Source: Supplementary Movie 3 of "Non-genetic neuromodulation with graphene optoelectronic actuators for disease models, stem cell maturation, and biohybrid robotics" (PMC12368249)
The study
The authors place neurons on light-absorbing graphene (reduced graphene oxide) so that light can stimulate them without genetic modification, and test uses including comparing human stem-cell models of Alzheimer's disease.

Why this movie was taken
It is part of the comparison of two 3-week-old cultures of human iPSC-derived neurons on graphene-coated coverslips: WTAD (left; wild type, from non-affected individuals) and M233L (right; carrying the familial Alzheimer's APP M233L mutation). In these experiments cells are loaded with the calcium dye Fluo-4 (brighter when calcium rises) and a single, spatially confined light pulse is given. The activation maps are computed pixel by pixel: a pixel's activation time is the onset of its stimulus-evoked calcium spike, and pixels without a clear event get no value. The blue image appears to be the fluorescence and the overlaid colours the activation times, but no colour key is shown. Numbers under each panel have no stated unit (probably pixels). No clock or scale bar is shown.

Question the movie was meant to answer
After a light pulse, where and when do calcium spikes occur in each network, and do the two cultures differ?

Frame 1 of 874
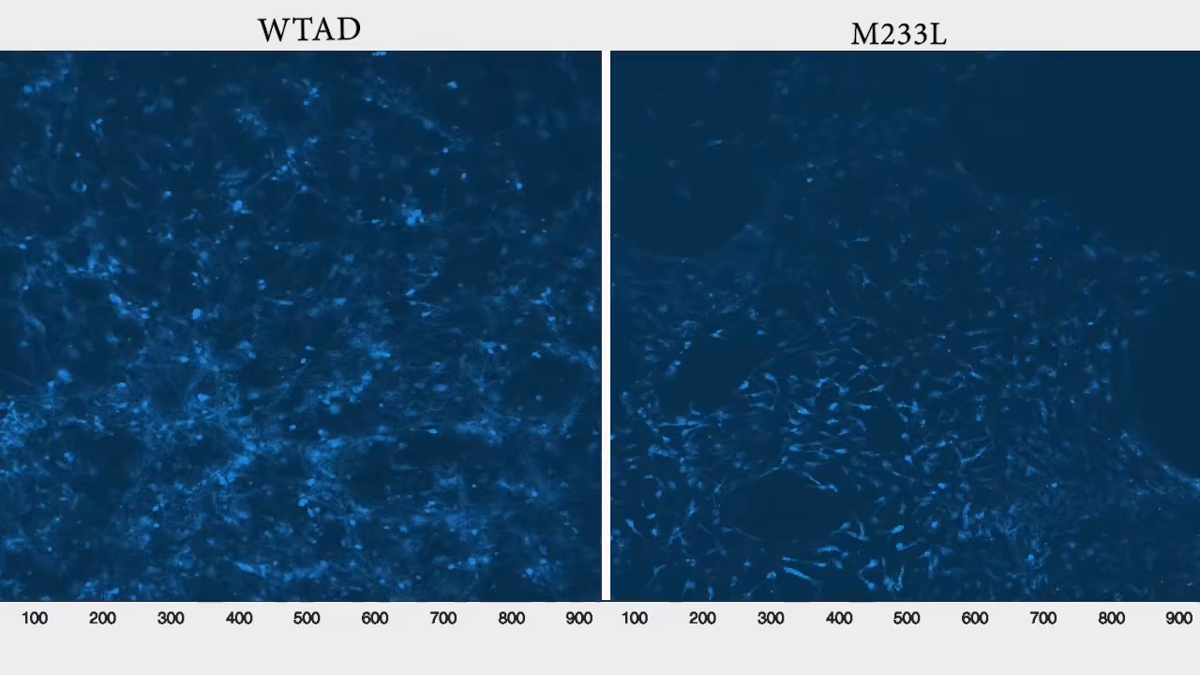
These are two living networks of human iPSC-derived neurons at rest, or at least before any mapped response, each growing on graphene that turns light into an electrical stimulus. Light absorbed by reduced graphene oxide is thought to displace charge at the cell-material interface and depolarise the overlying membrane. In neurons generally, enough depolarisation opens voltage-gated sodium and calcium channels, and the calcium entering the cell brightens Fluo-4. Firing can then recruit other cells through axons and synapses, so the order of calcium onsets tests both how excitable the cells are and how well they are connected. Familial Alzheimer's neurons are often reported to be hyperexcitable, which makes the comparison worthwhile.

No activation times are overlaid yet, so the signal here is baseline Fluo-4. The WTAD neurons form a nearly continuous culture, with rounded cell bodies gathered in clusters and joined by a fine mesh of neurites. The M233L cells lie more separately, many spindle-shaped with short processes, and they leave large areas with little or no cell signal that probably limit the routes for spread. Brightness alone cannot rank resting calcium, because Fluo-4 loading, cell density and focus also affect it, and one frame cannot exclude spontaneous activity.

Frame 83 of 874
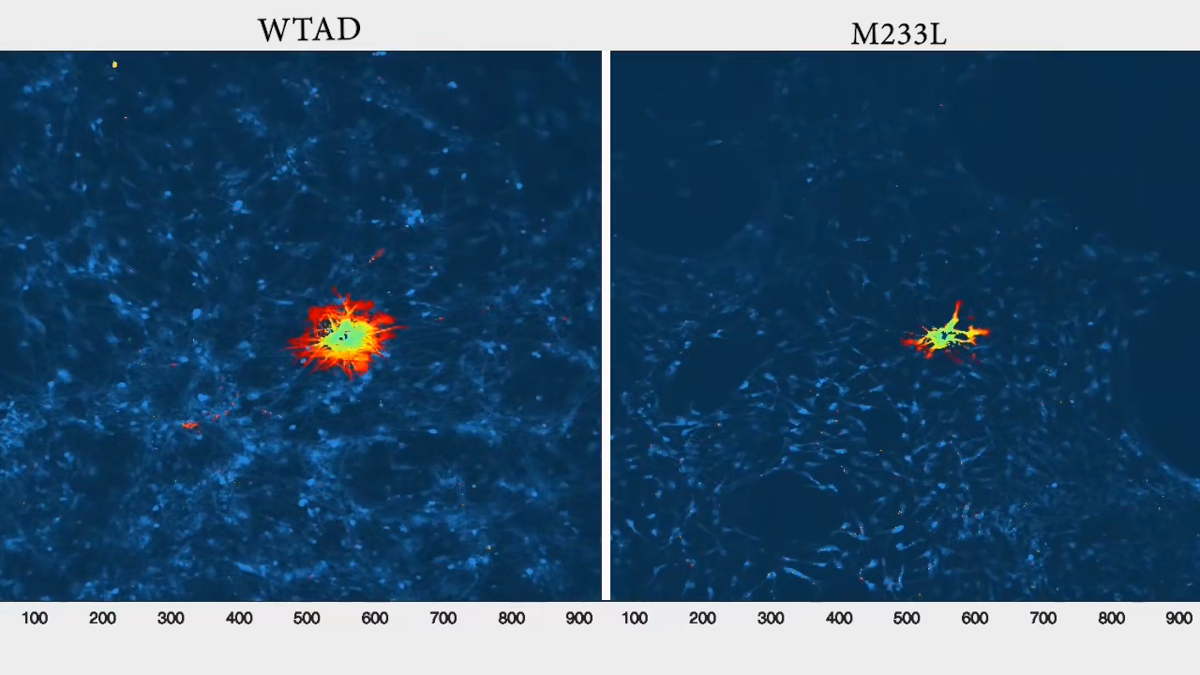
Both networks respond to the pulse, with calcium spikes starting in one small group of cells, probably those under the light spot, and then recruiting their surroundings. Each pixel's overlay value keeps shifting after it activates, so it seems to show time since onset: the centre is oldest and the rim newest. WTAD activity begins as a compact patch and widens in nearly all directions, its spiky edge following neurites. M233L starts about as early, but activates a smaller, branched area along a few processes.

The outward order suggests spread beyond direct stimulation, perhaps through axons and synapses, although released transmitter or ATP, or glia-like cells if present, could also carry a calcium wave. WTAD also gains small detached sites before the front reaches them, consistent with long-range connections or coincidental spontaneous firing. M233L's similarly early start argues against an obvious failure to be excited; its narrower spread may simply reflect sparser cells rather than the mutation.

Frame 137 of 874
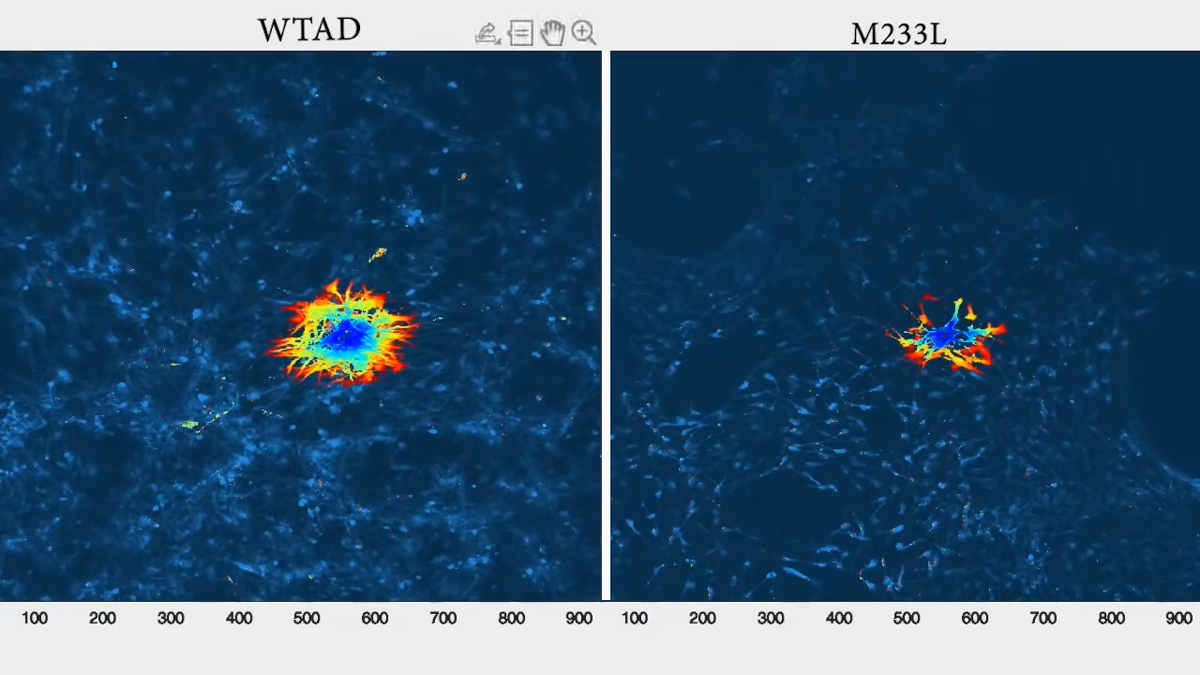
Both networks keep recruiting cells at their margins, with no sign of a sudden network-wide discharge. In WTAD, newly activated pixels form a rim around the older centre, and the responding area nearly doubles by growing in nearly all directions, led by thin spikes that probably follow neurites. M233L more than doubles its area: its few branches lengthen, and cells between and below them join, so its response becomes more radial but stays smaller and full of gaps. A few M233L sites activate just beyond the continuous area, so the signal may cross short gaps through processes too faint to see or by released transmitter or ATP.

This gradual, contiguous advance fits local cell-to-cell relay or a diffusing messenger better than axonal firing alone, which usually crosses such distances in milliseconds, but without a clock its speed cannot be measured. WTAD's detached sites age without spreading appreciably, so they are not acting as new wave sources. The two centres age in step, again supporting similar onset.

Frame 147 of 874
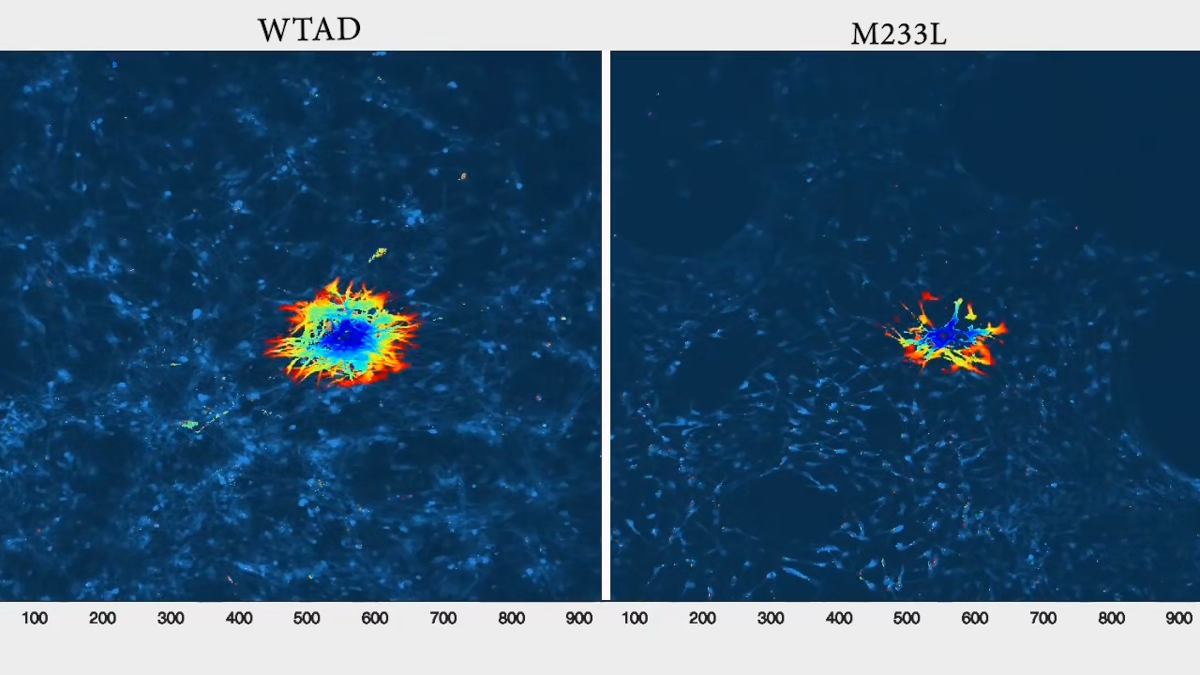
Both networks are still recruiting cells at their edges; the change looks small mainly because the interval is short. WTAD adds new area at roughly four-fifths of its recent pace, as neurite-like spikes creep outward in nearly all directions. M233L adds less, mainly at a small site above the branched centre, where activation fills in more of what is probably one cell or process, and at its left; the large gaps remain silent. So brief a dip in M233L does not show that its spread is failing.

The oldest zone widens in both cultures because cells that fired earlier have aged on the map; this is not a second calcium wave, nor evidence that calcium is still high there. WTAD's detached sites age too without recruiting neighbours. The steady advance suits a diffusing messenger or relay from cell to cell.

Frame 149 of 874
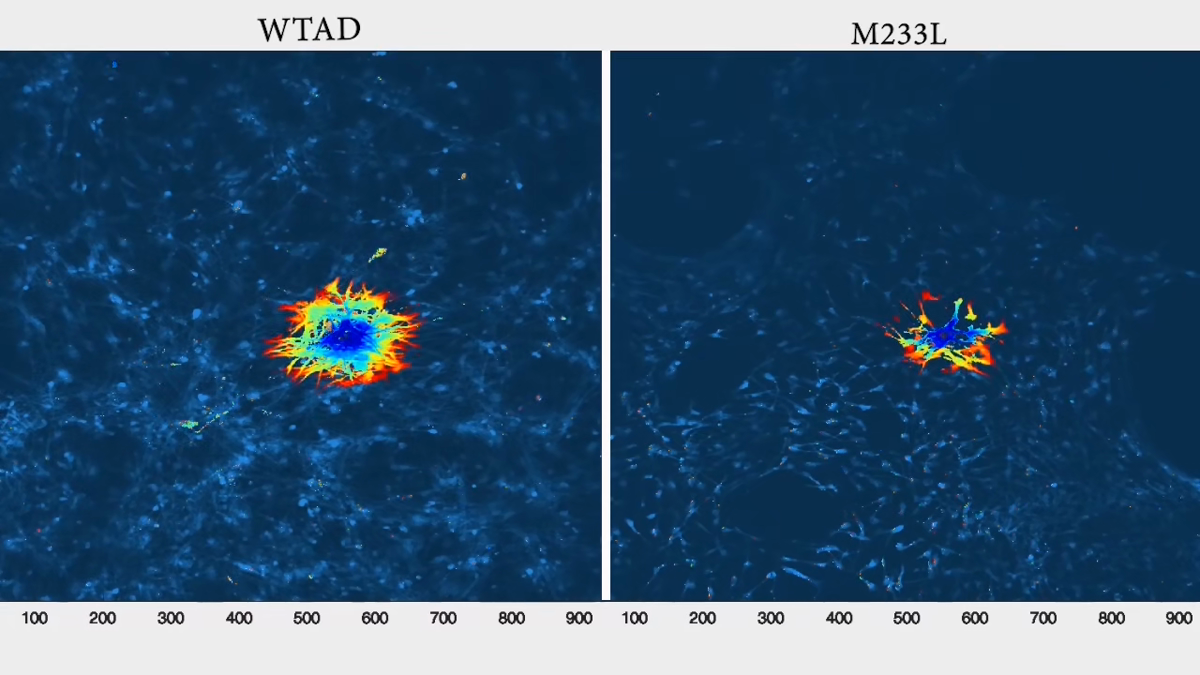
Neither network recruits a clear new group of cells over these two frames. WTAD's boundary and M233L's branched outline stay essentially in place, and any lengthening at WTAD's neurite-like tips is too small to separate from frame-to-frame variation. The mapped ages barely shift, so this pause reflects the short interval and does not show that either response has ended.

The stillness does argue against a fast, network-wide burst at this moment, since that should add many pixels across the culture at once. It remains compatible with a slow chemical messenger or stepwise relay between cells. WTAD's detached sites still recruit no visible neighbours, and the M233L cells beyond the branches remain unmapped. That means no clear onset was detected there, not that those cells cannot fire.

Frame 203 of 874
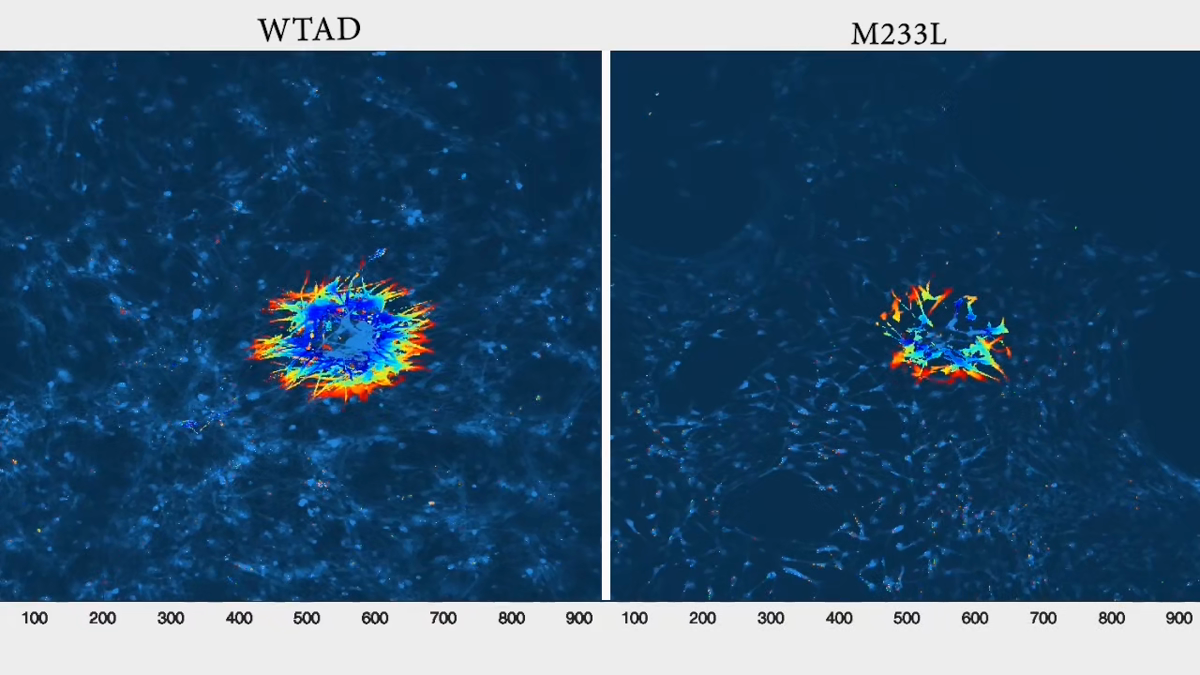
The calcium wave keeps moving outward in both networks while its origin drops off the map, so each response is turning from a filled patch into a ring. The overlay therefore appears to show only recent onsets: the lost centre means those cells spiked longest ago, not that their calcium has recovered. The same cells are now clearly brighter in Fluo-4 than they were before the pulse, most strikingly in WTAD, while cells ahead of the front keep their baseline. Calcium therefore probably stays raised well after onset, and dense cells alone cannot explain the bright centre.

WTAD recruits cells around its whole rim, and a thin process extends almost to the upper detached site, which only ages. M233L advances mainly through separate cells at its upper left and along its lower edge, leaving a broken ring. This continued advance still suits stepwise relay or a diffusing messenger.

Within WTAD's older zone, small spots now carry recent onset values, so a few cells there probably spiked late or fired again, without launching a second wave.

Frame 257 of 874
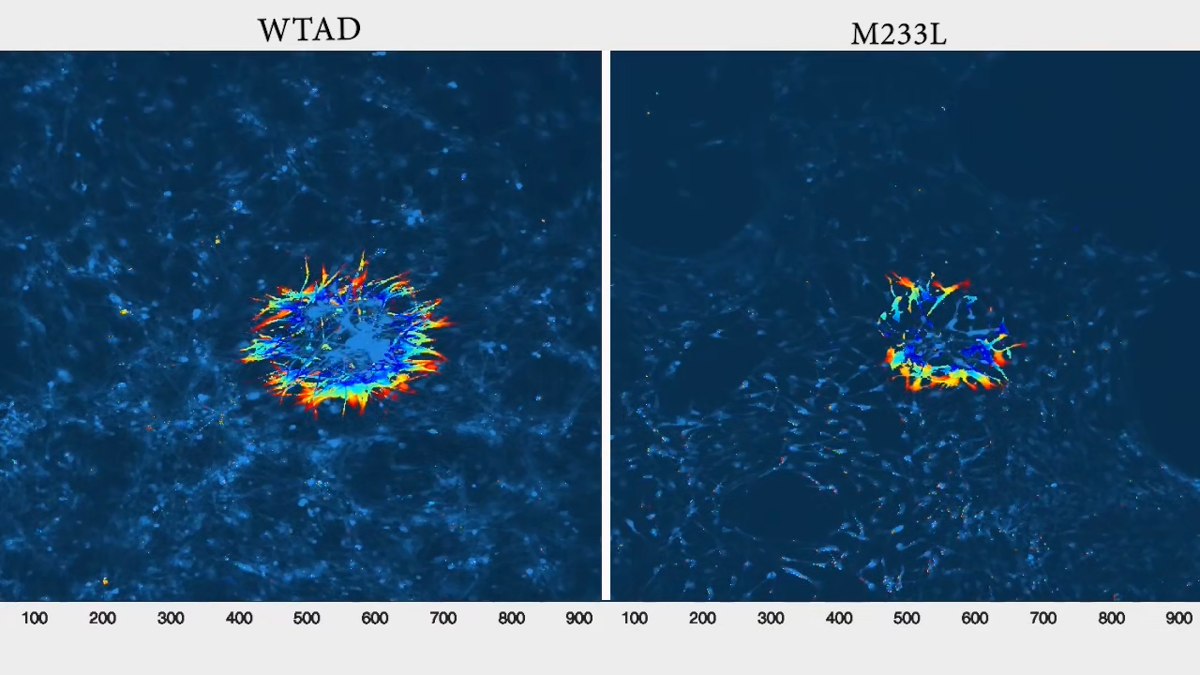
The calcium wave still travels outward in both networks, but it covers new ground more slowly in WTAD, whereas M233L recruits at nearly its earlier pace. In WTAD, the continuous rim of recent onsets has thinned and broken into spikes as the tips creep outward, leaving gaps between them. Neurites or thin cell processes therefore probably carry the front farther than the space around them. A weakening messenger or a falling chance of relay between cells could explain this slowing, though without a clock no absolute rate can be given.

M233L gains mainly at its upper-left cells, along its lower edge and through a process extending to the right. Its upper-right cells add little beyond them and age, so the spread remains patchy, probably because the cells are sparse.

WTAD's cleared centre enlarges and stays far brighter in Fluo-4 than before the pulse, dimming only slightly. That gradual change is better explained by prolonged calcium elevation than by leftover map shading. Its late-onset spots age without starting a second wave, and its earlier detached sites largely leave the map. A few new distant spots recruit no neighbours, so they may be spontaneous events or detection noise.

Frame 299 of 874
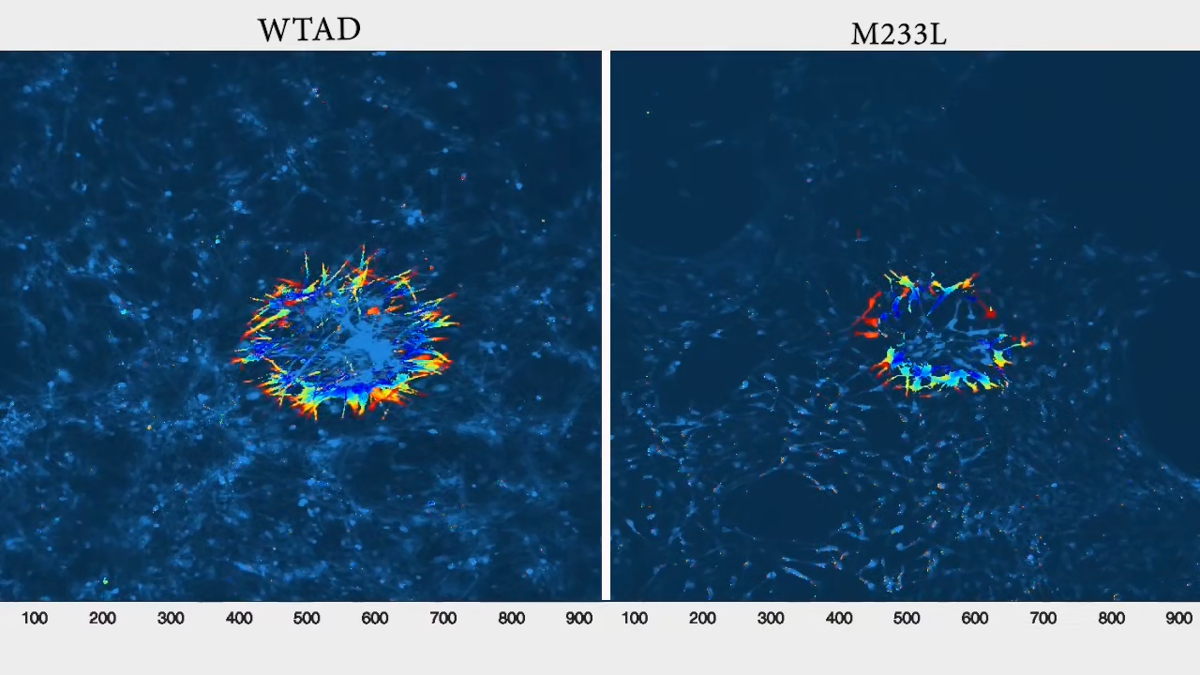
The calcium wave is still recruiting cells, but its advance now differs by direction. In M233L, a group to the left of the ring activates first as separate spots, which then fill in, and a cell at the upper right also joins, while the process on the right gains a little. Most of the lower edge only ages, so spread has nearly stalled there even though cells lie beyond it. Sparse cells alone therefore may not set the limit; weak coupling, low excitability or a fading messenger could contribute. The separate starts on the left suggest a signal crossing gaps, through unseen processes or a released transmitter or ATP.

WTAD creeps outward around much of its rim, mainly along neurite-like tips. Inside its older zone, one small site activates and enlarges, probably a late-responding or refiring cell, but starts no second wave. Most distant spots simply age. Both centres clear further as older onsets leave the map, which does not itself show calcium recovery.

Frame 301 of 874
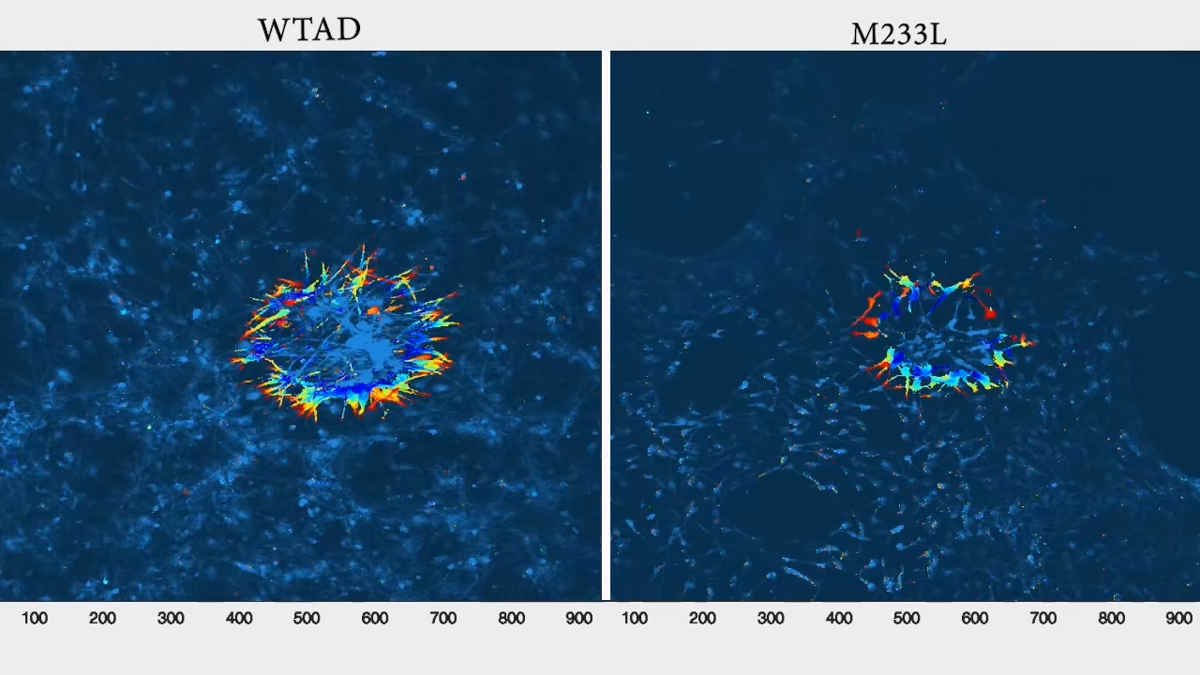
Neither network recruits a clear new group of cells over these two frames, so the slow outward wave barely moves. In WTAD the neurite-like tips hold their positions, with any lengthening within frame-to-frame variation, and the late-responding site inside the older zone neither grows clearly nor recruits neighbours. In M233L, a thin process beside the newly active upper-right cell may be starting to join it to the ring, and the group on the left may fill in slightly, but both gains are too small to call with confidence. The lower edge gains nothing clear.

Many tiny distant spots appear or vanish at once in both cultures, but fine detail of the whole picture is redrawn at the same moment, as expected from a refresh of the video compression. These changes therefore say nothing about whether remote neurons fired. Only distant sites that persist and age count as evidence of long-range events, as the earlier WTAD sites did.

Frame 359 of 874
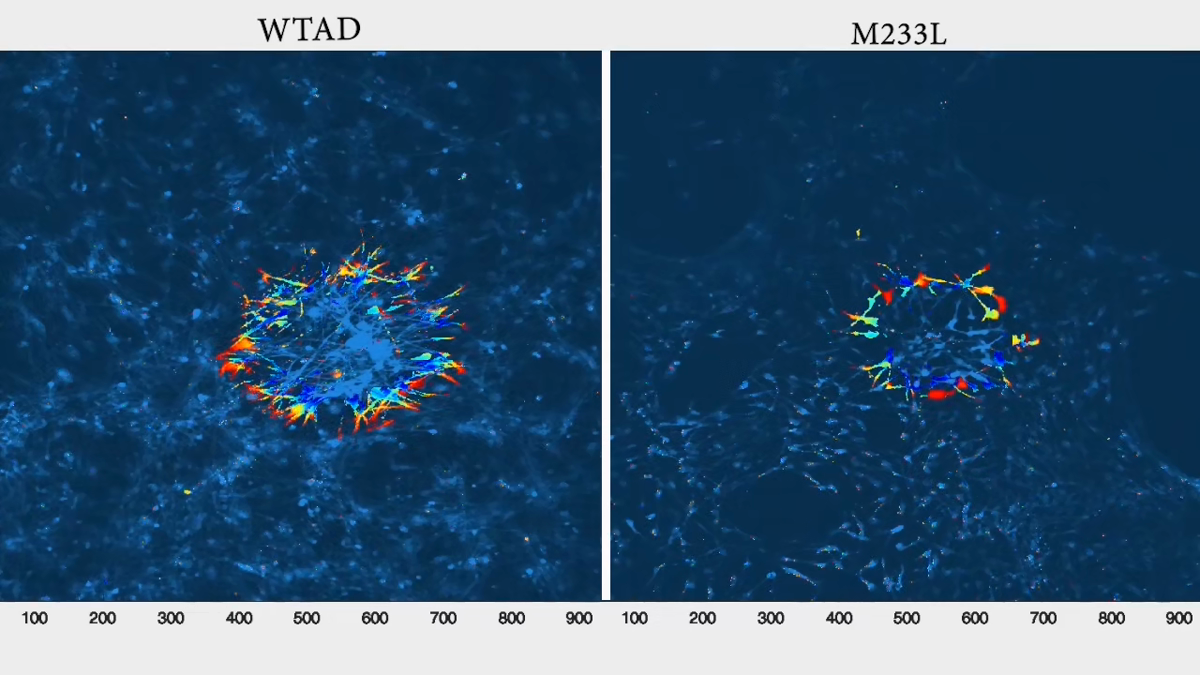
Both networks are still recruiting cells, but now in local bursts rather than along an even front. In WTAD, a cluster at the left margin activates first as a small site, swells outward into a broad patch, and then ages, while other margins gain mostly thin neurite-like tips. That cluster may have reached threshold late, or be better coupled than its neighbours. Another late site inside the older zone activates and ages without starting a second wave.

M233L gains little reach. Separate cells along the top and upper right activate, partly filling gaps in the ring, and a cell-sized patch then joins at the lower edge, so the stall noted there was a delay, at least locally. Neighbours firing at such different times suit cell-by-cell threshold crossing better than a uniform diffusing front, though uneven sensitivity to a messenger could look similar.

One distant site in each culture persists and ages, so these two are probably real calcium events, but neither recruits neighbours.

